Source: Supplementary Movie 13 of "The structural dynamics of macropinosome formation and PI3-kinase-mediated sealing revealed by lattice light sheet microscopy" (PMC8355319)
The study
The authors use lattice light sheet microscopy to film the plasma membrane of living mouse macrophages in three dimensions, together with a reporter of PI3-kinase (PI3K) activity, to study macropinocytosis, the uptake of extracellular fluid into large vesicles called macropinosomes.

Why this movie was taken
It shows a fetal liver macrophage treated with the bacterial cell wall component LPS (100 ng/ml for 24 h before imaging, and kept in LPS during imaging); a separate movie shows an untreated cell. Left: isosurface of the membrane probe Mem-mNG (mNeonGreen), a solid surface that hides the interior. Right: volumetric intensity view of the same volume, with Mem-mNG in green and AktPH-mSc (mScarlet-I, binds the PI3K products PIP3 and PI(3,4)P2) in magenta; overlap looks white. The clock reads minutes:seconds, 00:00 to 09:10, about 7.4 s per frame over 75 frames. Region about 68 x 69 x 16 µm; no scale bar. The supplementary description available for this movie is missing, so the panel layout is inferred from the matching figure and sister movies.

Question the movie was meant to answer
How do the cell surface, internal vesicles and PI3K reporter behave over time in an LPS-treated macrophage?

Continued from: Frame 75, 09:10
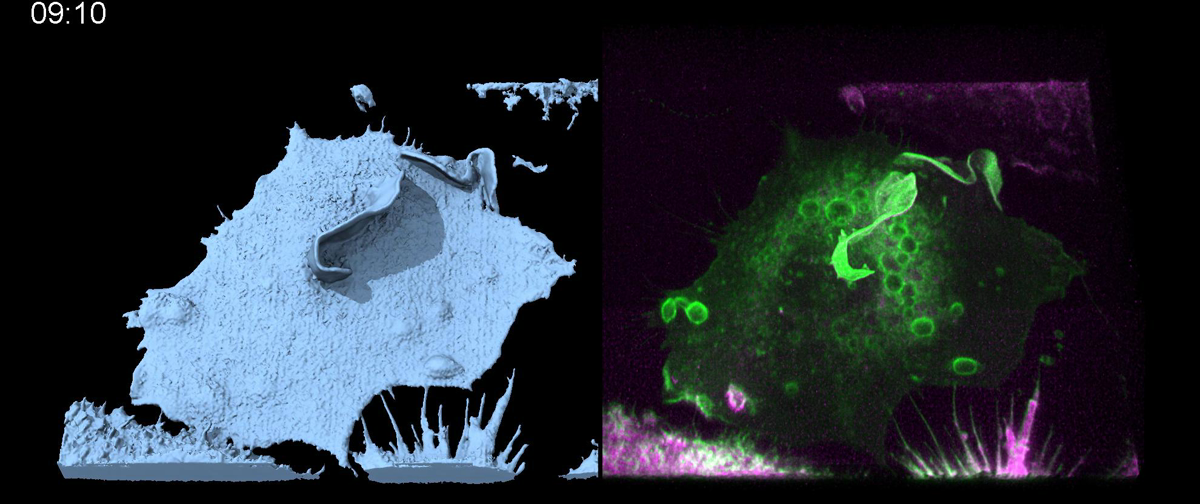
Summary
Macrophages drink by pushing actin-driven membrane sheets into folds and cups; closure traps fluid in macropinosomes, and PI3K products mark part of this process. This LPS-treated cell begins with ruffles crowded at one pole (00:00), but flattens them into many AktPH-rich bodies that fade, and raises sheets along the opposite side by 02:06. An AktPH-rich tangle fills the centre by 02:58, then moves to an edge by 03:58 and disperses. A petalled edge cup, prominent at 05:12, gives way to a cluster of probable new macropinosomes by 06:41 and a spreading lamella. Several compartments carry AktPH when they first appear or gain it after the surface above flattens, then lose it within tens of seconds to about two minutes; many keep a Mem-mNG ring. From 07:11 an AktPH-poor sheet grows beside the nucleus into a wall about 15 µm long that bends inward, still open, at 09:10. Meanwhile the cell spreads from roughly 1,000 to 1,600 µm² and its AktPH-bright area falls by well over half. AktPH-poor vesicles remain around the nucleus throughout, though folds sometimes hide them, so individual vesicles cannot all be followed.

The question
The movie answers partly. The surface answer is clear: ruffling repeatedly dies down and restarts at edges and over the cell body (00:00, 02:58, 05:12, 07:48, 09:10). The PI3K answer is fairly clear: AktPH marks selected folds (02:58), cup interiors (05:12) and probable new macropinosomes, then fades (03:13–03:58, 04:20–05:49, 07:11–07:48), while many tall sheets stay AktPH-poor (07:48, 09:10). The vesicle answer is weaker: rings persist beside the nucleus and in the side lobe (05:12–09:10) and two peripheral compartments shrink, but no sealing is resolved, and no fluid tracer proves uptake. One treated cell cannot show what LPS changed; in bone marrow macrophages, 24 h of LPS cut macropinosome formation by about 58% [PMC2576169], so this activity need not be LPS-induced.

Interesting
First, the sheet beside the nucleus grows and bends inward with little AktPH. Sheet building may need only low PI3K activity, with strong signal reserved for later steps; a PI3K inhibitor blocks cup closure but not ruffle closure in macrophages [PMC4310286]. I am fairly sure of the pattern, less of the meaning, since a thin sheet holds little reporter. Normalising AktPH to a cytosolic control and adding a PI3K inhibitor during growth would test this.

Second, some compartments brighten with AktPH after the membrane above them has flattened (05:27, 08:40–09:10). PI3K products may peak on the sealed vesicle rather than on the open cup. I am moderately sure of the timing, less of the cause, because contraction also concentrates signal and sealing is unresolved. A fluid-phase dye washed out at known times would show when each compartment closed.

Third, several rings beside the nucleus keep similar sizes for minutes, while one peripheral oval narrows from about 3.7 to 3.2 µm in a minute and another compartment contracts faster. Some older vesicles may resolve fluid slowly or be stalled. This is tentative, because their origin is unknown. Pulsed fluorescent dextran, Rab5 and Rab7 markers, and untreated cells would reveal age, maturation and any LPS effect.

